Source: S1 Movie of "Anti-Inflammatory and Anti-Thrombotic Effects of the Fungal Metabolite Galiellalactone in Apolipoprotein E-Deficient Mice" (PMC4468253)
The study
The authors feed atherosclerosis-prone ApoE-deficient mice a normal chow or western-type diet for 18 weeks, treat the western-diet mice with galiellalactone or vehicle for the last 6 weeks, and examine inflammatory gene expression, blood clotting and platelets at an injured artery.

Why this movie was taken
It is the representative sample for the normal chow group, which received neither galiellalactone nor vehicle as described. In a living, anaesthetised mouse, the left common carotid artery was tied off for 5 min to injure it, then released. Platelets from a donor mouse of the same genotype, labelled with carboxyfluorescein diacetate succinimidyl ester (green), had been injected through a jugular vein catheter. Single panel, intravital wide-field epifluorescence high-speed video, 10x water immersion objective, taken 30 min after the ligature. The frame interval is not stated and no clock is printed. Scale bar 100 µm.

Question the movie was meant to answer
How do the labelled platelets behave at the injured carotid wall in a chow-fed mouse, and how many stay in place rather than move or detach?

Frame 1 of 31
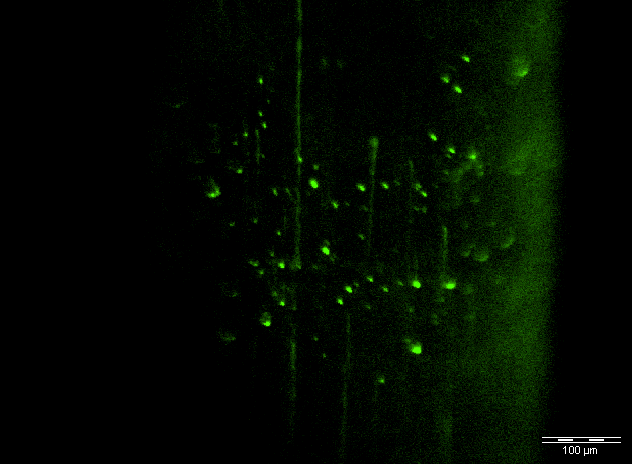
The system is an injured carotid artery under flow, where circulating platelets meet a wall stripped or activated by the 5 min tie. Intact endothelium normally keeps platelets away with nitric oxide and prostacyclin. From other work, once it is damaged, von Willebrand factor and collagen are exposed; platelet GPIb catches the former and slows the cell, GPVI signalling and integrin activation then lock it down, and released ADP and thromboxane recruit more. Only the CFSE-loaded donor platelets are visible, so host platelets, which are probably also attached, go uncounted. The movie tests how many donor platelets hold on 30 min after injury in a chow-fed mouse, without the western diet.

Two populations already appear. Several dozen platelets register as compact spots, scattered mostly singly or in small groups over the middle of the exposed segment, so they are arrested or moving slowly within this exposure. Others smear into long streaks parallel to the vessel axis, some over 100 µm, showing that blood is flowing and the lumen is not blocked. A few larger, brighter spots may be small aggregates, though defocus could enlarge single platelets. No large continuous thrombus is evident among the labelled cells. Firm adhesion versus slow translocation needs the following frames.

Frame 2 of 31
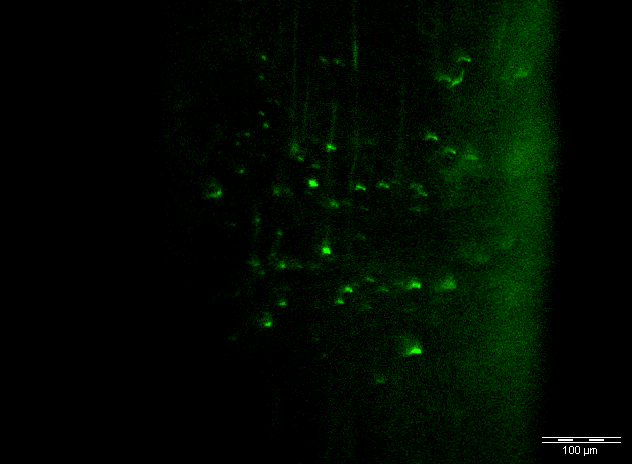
Most of the spot-like platelets in frame 1 are firmly held. The central singles, the row across the middle, the three near the upper far wall and the larger bright one downstream or upstream of them all keep their places and spacing, while every streak has been replaced by new ones. Bonds strong enough to resist this shear for at least one interval are probably integrin-mediated, since GPIb tethers alone usually let platelets creep along the flow axis.

Many held platelets, especially toward the bright wall, now look like similarly bent arcs. This is probably the artery moving with pulse or breathing during the exposure, not spreading or rolling, and the smearing also dims them, so fading alone is not detachment.

Exchange with the blood continues: the blob capping a streak in the centre of frame 1 is gone, so it was passing. A new bright spot now ends a short streak in the upper middle, a possible tether whose persistence must be checked. I see no growing aggregate.

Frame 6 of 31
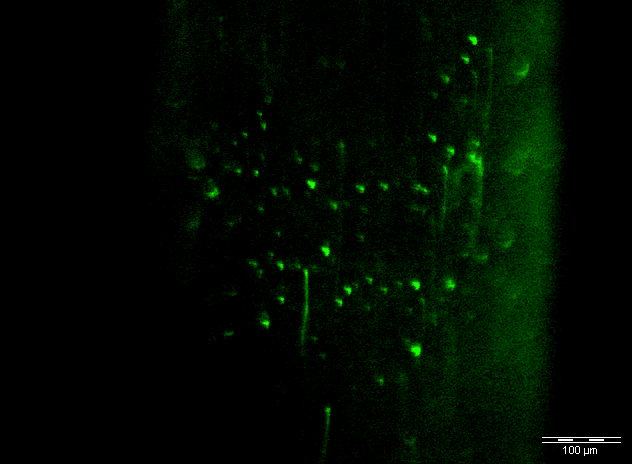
The injured wall keeps a stable set of bound platelets while sampling many more from the blood, and most contacts do not last. The central row, the row below it and the large bright spot hold their places through to this frame without creeping along the axis, which favours integrin-mediated adhesion. Their outlines tilted together and then became compact again, supporting arterial motion rather than spreading.

Turnover is confined to a few platelets. The possible tether in the upper middle did not hold, and other spots appeared for a single exposure, probably passing cells or brief GPIb contacts. One of the three I called held near the far wall is gone, so it was transient. A new platelet just beyond the remaining two has stayed for two consecutive frames, so it may be arresting.

The blurred spots now visible toward the opposite wall may reflect a focus shift rather than recruitment. No labelled aggregate clearly grows, and the new streaks show that flow continues.

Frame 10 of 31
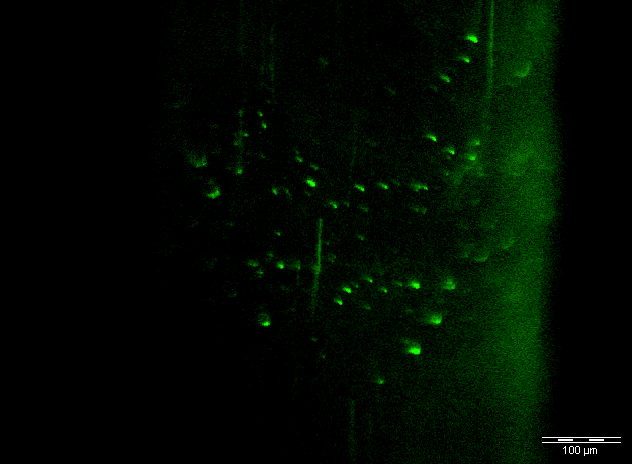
The injured wall keeps most of its bound platelets but is not a one-way trap: arrest, release and probably recapture all occur here. The newcomer near the far wall has now stayed in place, so it has probably arrested. Both central rows and the large bright spot also keep their positions.

Two bright platelets or small clumps held through frame 6 are lost while dimmer neighbours remain, so motion blur does not explain it. One below the outer end of the lower row goes at frame 7, the other, between the rows, at frame 9. At that second site one track ends and another begins, so a passing cell may have knocked it loose or its bonds simply failed under shear; integrin-mediated adhesion can be reversible when activation is weak.

Another bright body settles below the central row for two exposures, then leaves. A track of about 130 µm runs from its vacated site to the place beside the large spot where a bright body sits in the next frame. This is probably the same platelet carried downstream and recaptured, although a passing cell and a fresh arrival are not excluded. If so, blood flows from the upper row toward the lower one. No labelled aggregate is clearly growing.

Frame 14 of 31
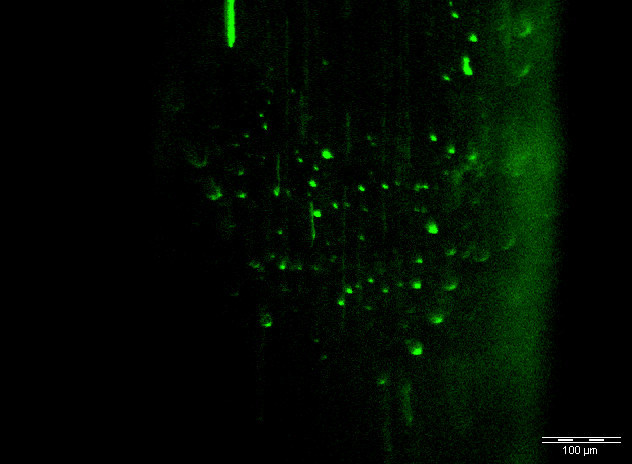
The injured wall still captures platelets 30 min after the tie, and over this interval arrivals slightly outnumber losses. Two bright bodies, one between the central rows and one above the upper row, appear abruptly and stay for two consecutive frames. A third has landed just below the upper row in the latest frame, beside a short track, so its hold is untested. They are at full brightness on arrival, suggesting that each is a small preformed clump or a strongly labelled platelet, rather than a deposit growing by platelet-on-platelet recruitment. Whether integrins have locked them down needs longer observation. A dimmer arrival near the lower row has held for three frames.

Other contacts fail: a bright platelet beside the upper row lasted only one exposure. A thick, intense streak, and a stretched body over one of the held platelets near the far wall, probably mark clumps passing or moving slowly along the wall.

The older rows hold their spacing, and the large bright spot and its neighbour also stay. Outlines are compact again as wall motion eases, so faint platelets becoming clearer are not all new.

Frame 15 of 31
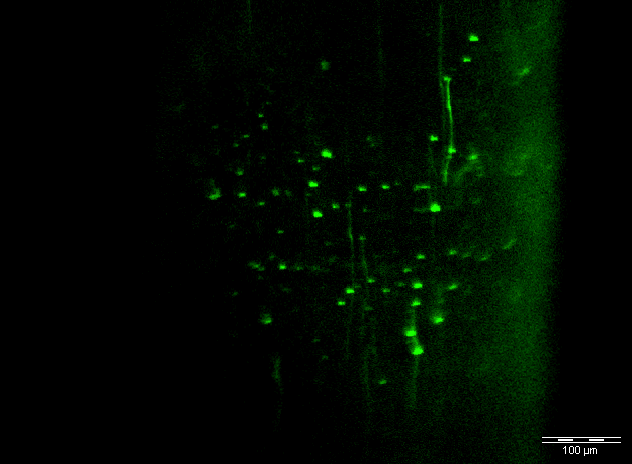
The wall is still turning platelets over locally while most of its bound population holds: both central rows, the two bright bodies above and just below the upper row, and the large bright spot all keep their places. On the far-wall side between the rows, one bright body has left its site and a similar one sits about 25 µm along the vessel axis. The shift runs opposite to the transfer that followed release at frame 9, so if that showed the flow direction, the body did not simply slide downstream. Replacement by a new arrival is more likely, though one transfer does not settle the direction.

Two or three spots are new near the large bright spot. They remain separate, and a faint trail along the axis runs through them, so they are probably platelets pausing there rather than a growing aggregate.

The stretched body near the far wall has gone, leaving one compact platelet, which supports a passing clump. Just beyond, a bright trail of about 130 µm runs between held platelets, fitting a cell moving slowly along the wall. None of these newcomers has yet shown lasting adhesion.

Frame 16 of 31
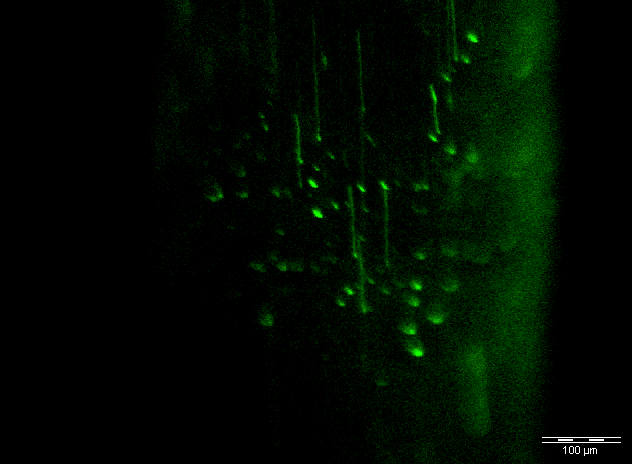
The wall both loses and retains platelets over this interval, and the bright newcomers split into two fates. The body above the upper row, which had held through several exposures, is gone, while its neighbour just below that row remains. The bright body that had appeared about 25 µm along from a vacated site has also left, so if it did slide and re-bind, the second hold was brief. Loss at full brightness while dimmer neighbours persist points to detachment, probably because few or weakly activated integrins were engaged.

The newcomers around the large bright spot have all stayed, still separate, so they may be arresting. Their haloed outlines match those of nearby older platelets, suggesting wall motion or defocus rather than growth.

The long trail near the far wall has cleared, leaving the platelets at its ends in place, so it was a passing cell. Fresh streaks show continuing flow; the broad, diffuse one is probably labelled cells moving outside the focal plane.

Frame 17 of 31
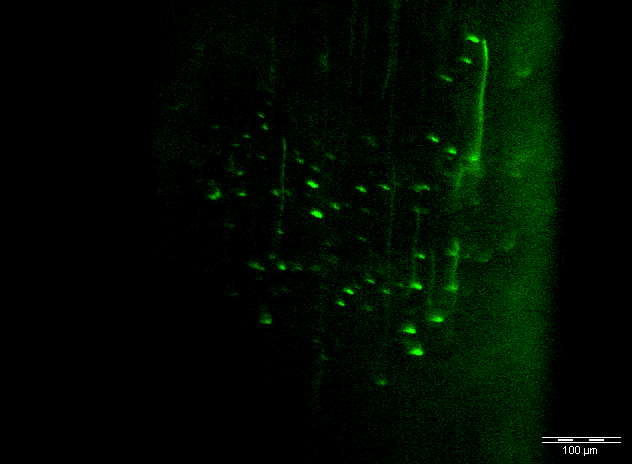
Most of the bound platelets keep their grip over this interval. Both central rows, the two bright bodies near the upper row and the large bright spot do not creep along the axis. The blurred, haloed outlines around the large spot have tightened into short bars, which supports wall motion or defocus rather than spreading or growth. Faint platelets on the side away from the bright wall also sharpen together, so they are probably not new arrivals.

The newcomers near the large spot now diverge: one is missing while its neighbours remain, separate and bright. Its bonds probably failed before firm integrin adhesion was established, so not all of that group is arresting.

Near the far wall, a platelet or small clump leaves an intense track of about 150 µm. The track ends over a diffuse, already present body, so it could be contact there or just overlap; capture is unproven. The earlier streaks have cleared and new ones show that flow continues.

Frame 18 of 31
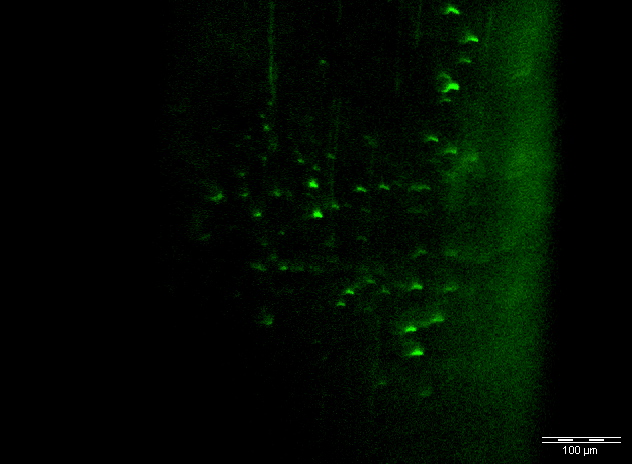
The injured wall gains several contacts over this interval, mostly near the far wall, while its established platelets hold. A very bright body now sits about 16 µm from a platelet already held there, with a smaller newcomer just beyond it. Another bright body has appeared further along the axis. Such close arrivals could be the start of platelet-on-platelet recruitment, where ADP, thromboxane and fibrinogen bridging would help, or separate captures on a sticky patch of wall. The bright one appears at full intensity, so it is probably a preformed clump or a strongly labelled cell, and one exposure cannot show lasting adhesion.

The intense track has cleared, and the diffuse body at its end is dimmer, so capture there now looks unlikely; the cell probably passed on. The shorter trails nearby have also gone, leaving the platelets along them in place. Both central rows, the bright bodies near the upper row and the large bright spot keep their positions. Their outlines are bending into arcs again, consistent with wall motion.

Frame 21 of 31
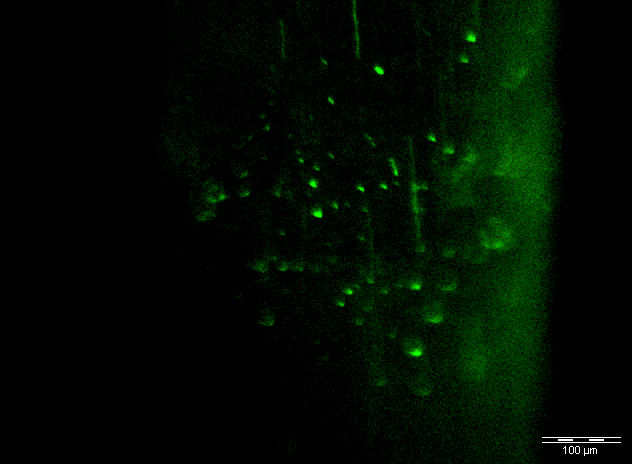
The injured wall sheds much of its recent gain, while its older bound population holds. The close group near the far wall has come apart: the very bright body and smaller newcomer left first, as a thick streak appeared beside their site, then the platelet held next to them disappeared too. This weakens the idea of platelet-on-platelet recruitment; ADP and fibrinogen bridging, if engaged, did not stabilise the group. Passing clumps or displaced neighbours may have helped break the bonds.

A bright neighbour of the large bright spot has also detached, but that spot remains, as do both central rows and the two bright bodies near the upper row. Other contacts lasted a single exposure.

Capture continues: a bright body now sits well above the upper row, close to where a fainter spot paused one exposure earlier, but its adhesion is unproven. The broad body toward the bright wall is probably an out-of-focus cell or clump, since nearby held platelets carry similar haloes, so it is not evidence of thrombus growth.

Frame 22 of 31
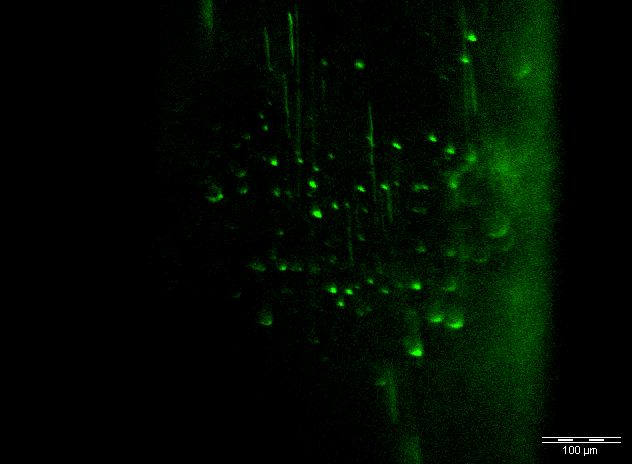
The injured wall swaps short-lived contacts while its established platelets hold. The bright body well above the upper row has gone, so it never arrested. A dimmer one now sits about 25 µm away, but mostly across the flow axis, so it is more likely a separate capture than the same platelet sliding. A short thick trail just above the upper row, probably a platelet translocating on brief GPIb–von Willebrand factor bonds, has also cleared without a proven arrest. The faint bar-shaped platelet further above that row has been bound since the start and stays, although a new streak now runs across it.

Bright single arrivals appear at scattered sites: above each end of the upper row, beside the lower row, and about 25 µm from a haloed platelet near the large spot. None touches a neighbour clearly enough to indicate aggregation, and one exposure cannot show firm adhesion.

The thick streak has cleared, leaving the platelets beneath it in place, so that passing cell or clump did not displace them. The broad body by the bright wall has narrowed into a dimmer arc, supporting defocus over thrombus growth. Numerous new streaks confirm continuing flow.

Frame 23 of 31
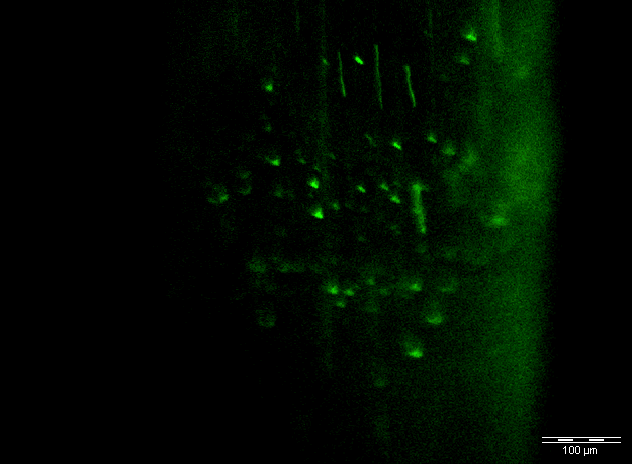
The injured wall sheds one bright newcomer while its established platelets hold. The body about 25 µm from the haloed platelet near the large spot has gone at full brightness, whereas that neighbour and the large spot remain, dimmer. It probably detached before integrins locked it down. The bright arrivals above each end of the upper row are still in place, so they have outlasted a brief tether.

Two possible captures follow. One platelet sits about 20 µm from a held member of the upper row, near where a streak ran before; another lies just beyond the former end of a streak well above that row. Each could be the same cell slowing down or a separate arrival. A thick trail of about 60 µm now starts over a held pair in the upper row, so it may be a clump passing or a platelet pulling away.

Many held platelets blur together, and the arc by the bright wall has become a short bar, fitting wall motion or defocus rather than mass release or thrombus growth.

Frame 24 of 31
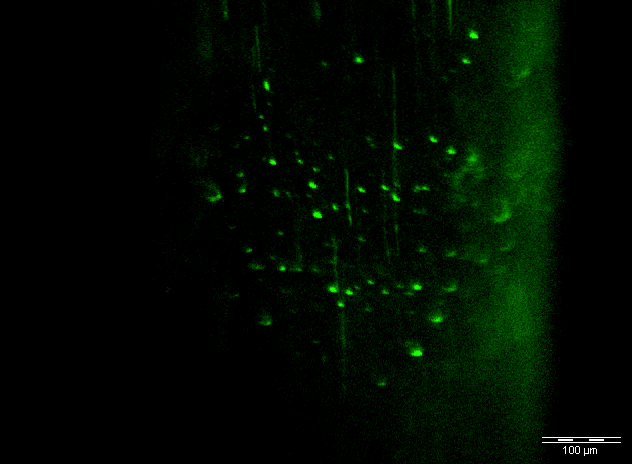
The injured wall keeps its bound platelets with no clear detachment over this interval, and recent captures hold. The two possible captures near and well above the upper row are still in place, as are the bright bodies above each end of that row. All have outlasted a passing contact, so integrins may be engaging, though slow GPIb release is not excluded.

The thick trail over the held pair has cleared and both members remain, so it was probably a clump passing rather than a platelet pulling away. The three short trails above the upper row left no platelet at their ends. A new trail of about 70 µm lies roughly in line with one of them, possibly the same cell still translocating, while longer, fainter streaks cross held platelets without displacing them.

Faint members of the lower row sharpen together as wall motion eases, so they are mostly not new arrivals. No labelled aggregate grows.

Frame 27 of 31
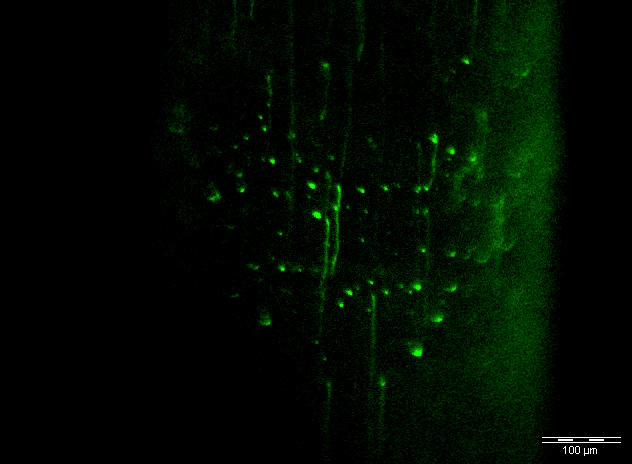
The injured wall now sheds most of its recent bright captures and one long-held platelet, while the rest of the older bound population stays. The platelet about 20 µm from the upper row and the capture well above its outer end go first, at frame 25. One body above the row's far-wall side, another further above it and the bright member beside the lower row follow at frame 26; the body above the opposite end still holds. Integrin adhesion was therefore less secure than I suggested at frame 24; these cells probably sat on few or weakly activated integrins.

The platelet that arrived near the far wall at frame 5 leaves too, after about 20 exposures in place. Its outline draws out along the axis at frame 25, unlike its neighbours, and at frame 26 a track of about 100 µm crosses its empty site. Long residence thus does not guarantee permanent adhesion, and a passing cell may have dislodged it.

Two bright newcomers, one just above the upper row and one below the lower row, lasted one exposure. A haloed body by the bright wall has gone while similar neighbours remain, so defocus alone is an unlikely cause. Several intense tracks, some over 100 µm, now run between or over held platelets without dislodging them. No labelled aggregate grows.

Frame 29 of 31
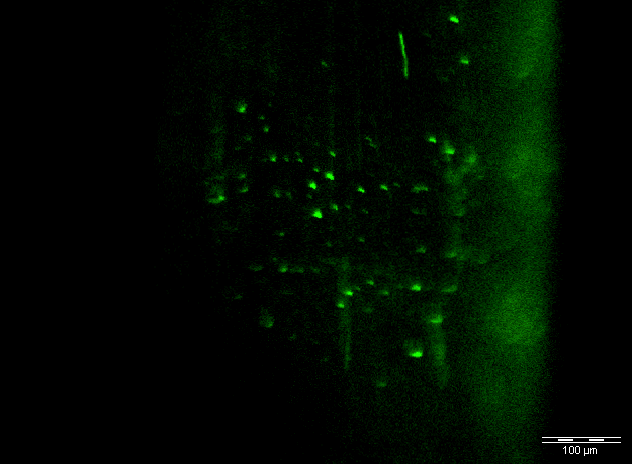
The injured wall has stopped its net loss: established platelets hold, and a bright newcomer has appeared just above the upper row, where a faint track began. A bright body is there in two consecutive exposures, but in the second it lies about 9 µm further along the axis relative to its held neighbours. It may be a platelet creeping on weak GPIb bonds before integrins lock it, or one cell replaced by another, so arrest is not yet shown. Other contacts fail within one exposure, including a platelet to the side of that row and a haloed body beyond the large bright spot.

Well away from the row along the axis, a bright body is replaced by one about 25 µm away, mostly across the flow axis, so this is probably a separate capture. Another has just landed away from the bright wall.

The intense tracks have cleared, leaving the held platelets beneath them. A new one, about 55 µm long, marks a cell moving slowly, perhaps on GPIb tethers. Broad, diffuse streaks are probably out-of-focus cells in flow. No labelled aggregate grows.

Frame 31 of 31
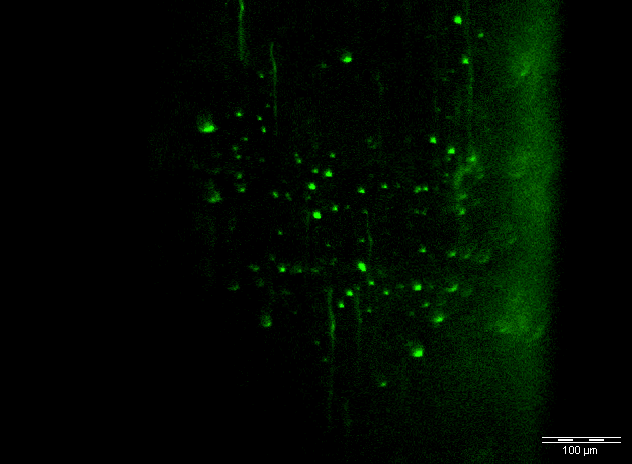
The injured wall ends the movie as it began: a stable set of separate bound platelets with brief contacts around it. Both central rows, the pair near the far wall and the large bright spot still hold without creeping, which fits integrin-mediated adhesion on von Willebrand factor or collagen, though the movie cannot show which bonds act.

Turnover continues. A platelet above one end of the upper row is lost, and a bright body beside the row's other end lasts one exposure. The bright body that had landed away from the bright wall shifts or is replaced by one about 10 µm away, then disappears, leaving a dimmer platelet nearby. Three bright bodies are new in this last frame, including one between the rows, so their adhesion is unproven.

Compact outlines show wall motion easing, making faint older platelets clearer rather than adding many. Fresh streaks confirm flow, and no labelled aggregate has grown; unlabelled host platelets remain unseen.

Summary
The injured carotid wall holds single platelets while blood continues to flow past it. From other work, von Willebrand factor slows platelets through GPIb, which cannot secure them alone; collagen receptors and activated integrins then hold them firmly (PMC4284388). This movie does not show which bonds act. No clock is available, so times are frame numbers, starting about 30 min after the tie.

At frame 1, about 70 compact labelled spots already sit on the wall, and most keep their places to frame 31. Their outlines tilt or blur together around frames 2, 18–20 and 23, then recover as the artery moves.

A smaller, changing group arrives and leaves. One bright body leaves its site at frame 9 and probably is recaptured about 130 µm away beside the large bright spot, where a platelet then stays to the end. Another bright arrival, just below the upper row at frame 14, also stays. A close group near the far wall forms at frame 18 and has come apart by frame 21. Captures seen at frames 22–24 are mostly lost by frame 27. No labelled aggregate grows and flow never visibly stops.

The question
In this chow-fed mouse, most labelled platelets seen on the wall adhere singly and stay, while others pass, pause briefly or detach. Of 72 compact sites at frame 1, 55 are occupied at frame 31; chance overlap would explain about six, so roughly 50 (about 70%) are kept. About 40 are detected in at least 27 of the 31 frames. Losses include two bright bodies near the lower row at frames 7 and 9, and three near the far wall: one by frame 3, one at frame 20, and one at frame 26 that had held since frame 5.

The movie answers partly. Behaviour is clear, but the count depends on detection of faint, moving spots, and an occupied site need not always hold the same platelet. Adhesion time is unknown without a frame interval, host platelets are unlabelled, and one mouse cannot show a diet or drug effect.

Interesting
1. Platelets already bound usually stay, whereas most bright newcomers last one exposure. Brightness does not explain this: 15 of the 18 brightest sites at frame 1 are kept, against 25 of 34 of the dimmest, and held platelets dim little over the movie. Early bonds may be weak until integrins engage, but the first frame also naturally samples long-lived contacts. Fairly sure of the pattern, unsure of the cause. Test: timed imaging of each platelet from landing, with an integrin blocker.

2. Some losses coincide with tracks at the vacated site (frames 9 and 26), and one platelet left after about 20 exposures. Passing cells may dislodge held ones, or the tracks may be the released cells. Many other tracks cross held platelets harmlessly, so coincidence is possible. Low confidence. Test: faster imaging with all platelets labelled by anti-GPIb.

3. Moving platelets leave both long faint streaks and short intense tracks of about 50–80 µm (frame 23). The short tracks may be slow cells translocating near the wall. Fairly sure of two track types, less sure of the mechanism. Test: timed high-speed confocal imaging with GPIb or integrin blockade.

